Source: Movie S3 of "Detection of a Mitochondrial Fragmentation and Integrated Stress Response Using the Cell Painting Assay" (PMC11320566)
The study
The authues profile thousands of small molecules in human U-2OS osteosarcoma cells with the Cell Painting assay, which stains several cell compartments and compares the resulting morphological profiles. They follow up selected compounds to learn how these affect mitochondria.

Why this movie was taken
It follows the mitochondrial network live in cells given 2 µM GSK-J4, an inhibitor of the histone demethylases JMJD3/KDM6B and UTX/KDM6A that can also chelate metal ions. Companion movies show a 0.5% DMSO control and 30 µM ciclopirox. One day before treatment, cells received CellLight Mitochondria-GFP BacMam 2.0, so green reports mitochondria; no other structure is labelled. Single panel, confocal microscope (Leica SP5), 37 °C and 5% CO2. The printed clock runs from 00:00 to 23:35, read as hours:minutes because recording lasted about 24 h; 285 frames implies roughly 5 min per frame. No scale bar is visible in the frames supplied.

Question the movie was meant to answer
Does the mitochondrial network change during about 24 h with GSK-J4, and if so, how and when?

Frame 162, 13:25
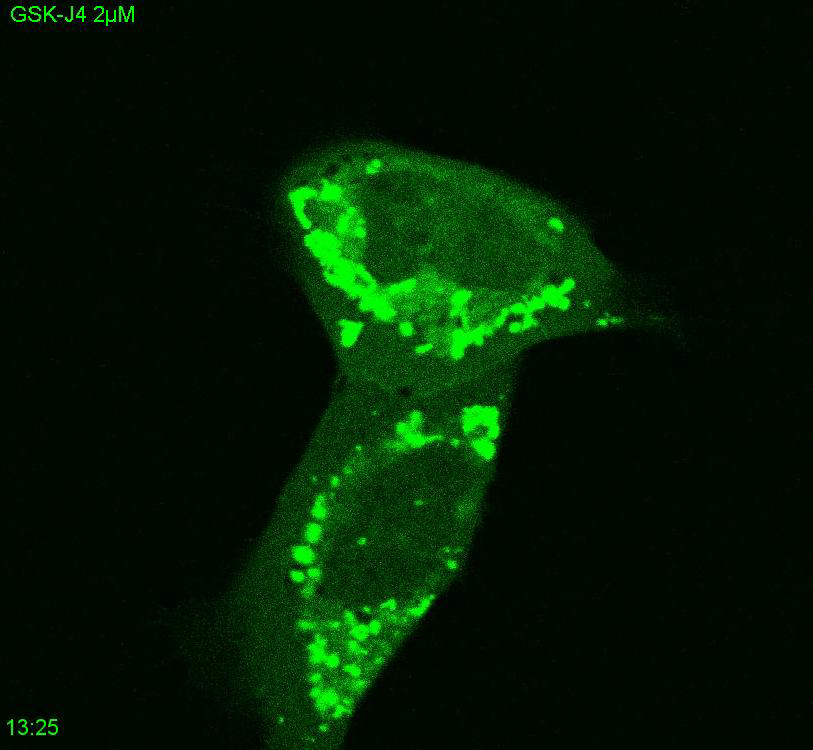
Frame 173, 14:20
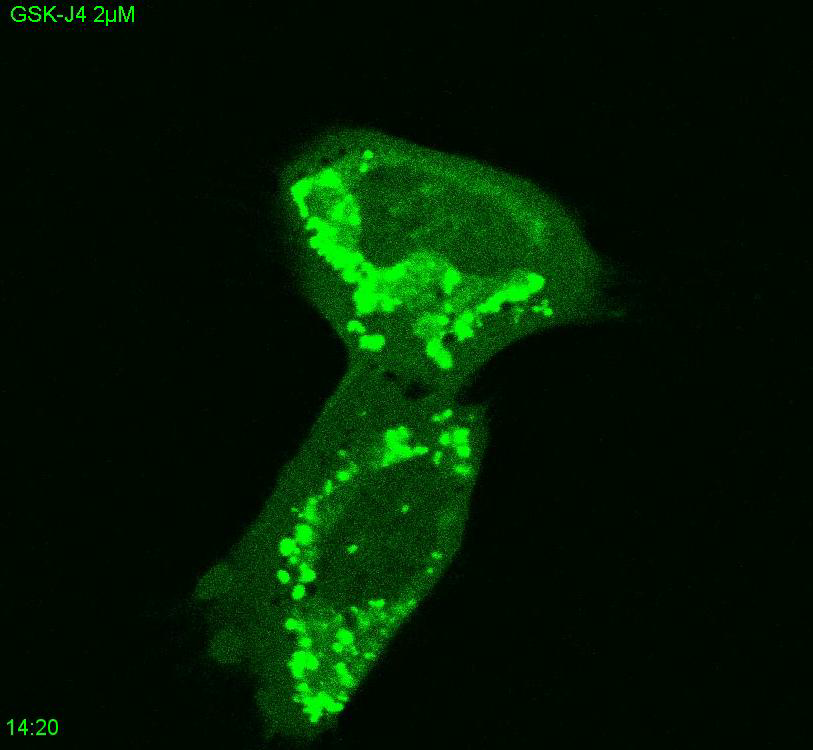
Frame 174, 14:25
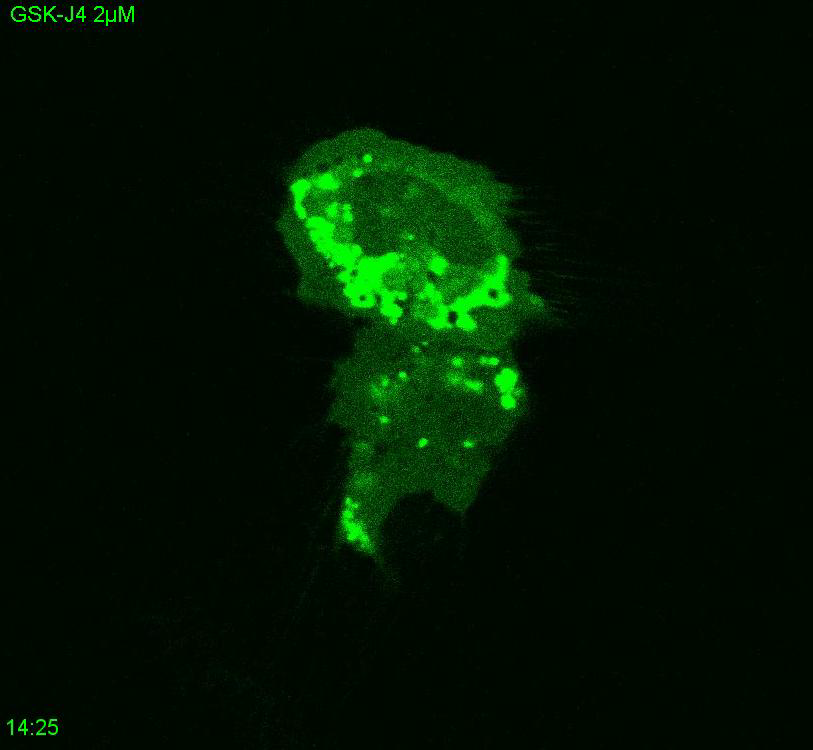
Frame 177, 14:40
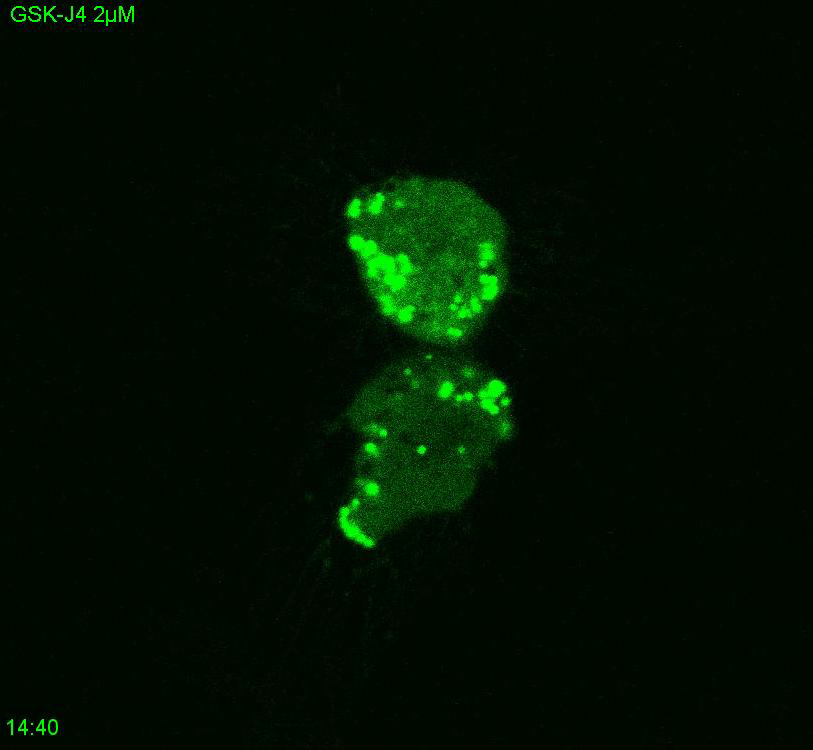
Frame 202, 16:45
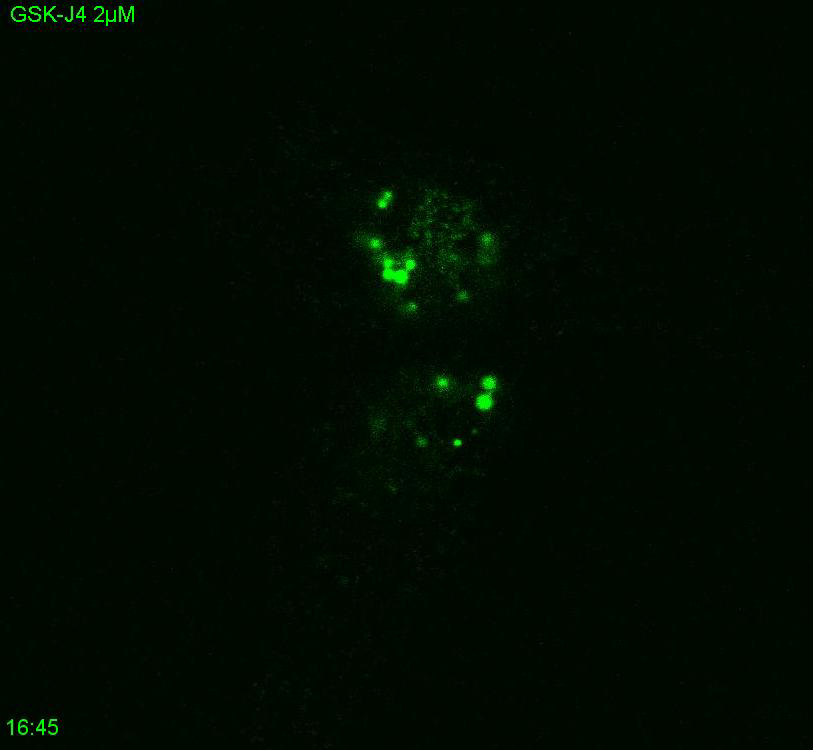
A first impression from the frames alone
Both cells contract within the same five-minute interval after about 14 hours. Seen: at 14:20 both cells are still spread. At 14:25 both have pulled in, with fine strands left at the former edge, and by 14:40 both are compact. Established: sister cells can die with correlated timing, and touching cells can share signals. Drug-induced death in unrelated cells usually varies by hours. Inference: the coincidence points to a shared trigger, such as junctional or ATP/calcium signalling, sisterhood, the mechanical pull of one cell on the other, or an outside event such as a medium or temperature disturbance. Two cells cannot separate these.

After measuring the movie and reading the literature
Two touching drug-treated cells collapse five minutes apart
After about 14 hours in the drug GSK-J4, the only two cells in view, which touch each other, shrink and apparently die almost together, the lower about four minutes ahead of the upper, although the paper says it failed to detect cell death with this treatment.

The cause of the coincidence cannot be tested here: there is one pair, one event and no reporter of any signal. What is seen is firm. In the GSK-J4 movie, 2 of 2 cells are spread at 14:20 and pulled in at 14:25, with fine strands on their former edges. Outlined area falls 35% in one frame, against at most 6% in DMSO and 12% in ciclopirox. Background is flat and the rounding lasts, so a focus or stage error is not the explanation.

'Same five minutes' needs refining. The lower cell is nearly done at 14:25, the upper at about 14:40; half-contraction is 3.5-5 min apart, lower first, for every threshold and dividing line tried. Nor was it wholly sudden: the upper cell's tip had withdrawn for hours, the neck narrowed, a notch opened at the shared border, and the lower cell blebbed at 14:20.

Both cells were changing long before. Diffuse GFP rises some 7-fold in each, by leak or failed import (inference). It falls about 30 min after contraction, again lower first by about 5 min, though focus may contribute. After that both are static.

The simplest account is a shared load: same drug, light and viral GFP, perhaps same mother. Filmed DMSO cells survive, and unfilmed GSK-J4 populations show no rise in PI or caspase and near-normal respiration at 24 h, so drug plus imaging or transduction is a fair inference. Local coupling is the main rival: the lower-first order recurs in two steps. I first thought the upper cell's earlier GFP rise strengthened it, but the lead runs from 48 to 118 min by half-rise and reverses at two-fold, so it counts for little. The upper cell also contracts about its own centre, so dragging alone is not enough. An outside disturbance is less likely, though the field jumped 12-15 px just before. In ciclopirox, 1 of 3 cells contracted alone, under another drug.

The paper does not report the event; it says death was not detected at 48 h. That holds for its population data, while the cells of its own Movie S3 apparently die. Late frames of that movie therefore show dead or dying cells, not just fragmented mitochondria. This caveat, limited to two cells, is the useful result.

The nearest paper opened, on correlated death of sister cells, makes near-joint death ordinary; neighbour-triggered death and strands left by dying cells are also known. What remains is one more case, mechanism open.

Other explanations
1. Local coupling, lower to upper (mechanical release, junctional or diffusible signal): about 0.25. For: shared border that starts to open just before; lower-first order with 4-5 min lag in both contraction and loss of diffuse GFP. Against: n = 1; no signal measured; the upper cell contracts about its own centre (centroid row 249, 244, 248 at frames 173-175), so dragging alone is not enough; the reversed order in the slow phase is measure-dependent.
2. Outside disturbance near 14:20: about 0.1. For: joint onset; jitter of 12-15 px at 171-172. Against: jumps of 10-12 px at 121, 125, 133, 142, 161 without collapse; precursors at least 35 min earlier; nothing at this clock in the other movies, though a common run is unknown.
3. Chance: about 0.1; untestable with one pair.
4. Focus/display artefact as whole cause: below 0.02. Focus does affect which spots are visible after 174 and at 267.
5. Mitosis: below 0.02; neither cell divides and both stay static.

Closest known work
Nearest: PMC6303304 (opened): sister leukaemia cells under vincristine have correlated time-to-death, and it cites reports that sisters undergo apoptosis 'quite synchronously'. Same: near-joint death of a pair under drug. Differs: known sisters, many pairs. Left as new: only one U-2OS/GSK-J4 pair with lower-first lag of about 4 min, lineage unknown.
PMC4496347 (opened): death spreads from a photo-injured cell to gap-junction-coupled neighbours, reduced by a blocker; photosensitiser used, signals measured.
PMC11639682 (opened): ferroptosis travels between cells at about 5.5 µm/min, including U-2 OS; an iron chelator slows or halts it, which speaks against it here if GSK-J4 chelates.
PMC12528690 (opened): dying cells retract and leave substrate-bound fibres, like the strands here.
PMC8718804 (opened): blue imaging light can damage cells, with delayed death in its model.
PMC13470865 (opened): GSK-J4 is a metal ionophore and induces apoptosis in myeloma cells.
PMC4461398 (abstract only): variable death timing.

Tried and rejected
Upper cell's lead in diffuse GFP as proof of coupling: first measured as 45 min, then 48-118 min by half-rise but reversed (lower ahead 9-32 min) at two-fold; downgraded. Stage/focus artefact: rejected for contraction, kept as a partial cause of later dimming. Same-clock event in other movies: none. Ferroptosis wave speed: dropped, no scale bar. Sisterhood: not testable, cells already adjacent at frame 1. A check mixes mitochondria and cytosol and was not used for timing of GFP. A check failed; rerun as a check.

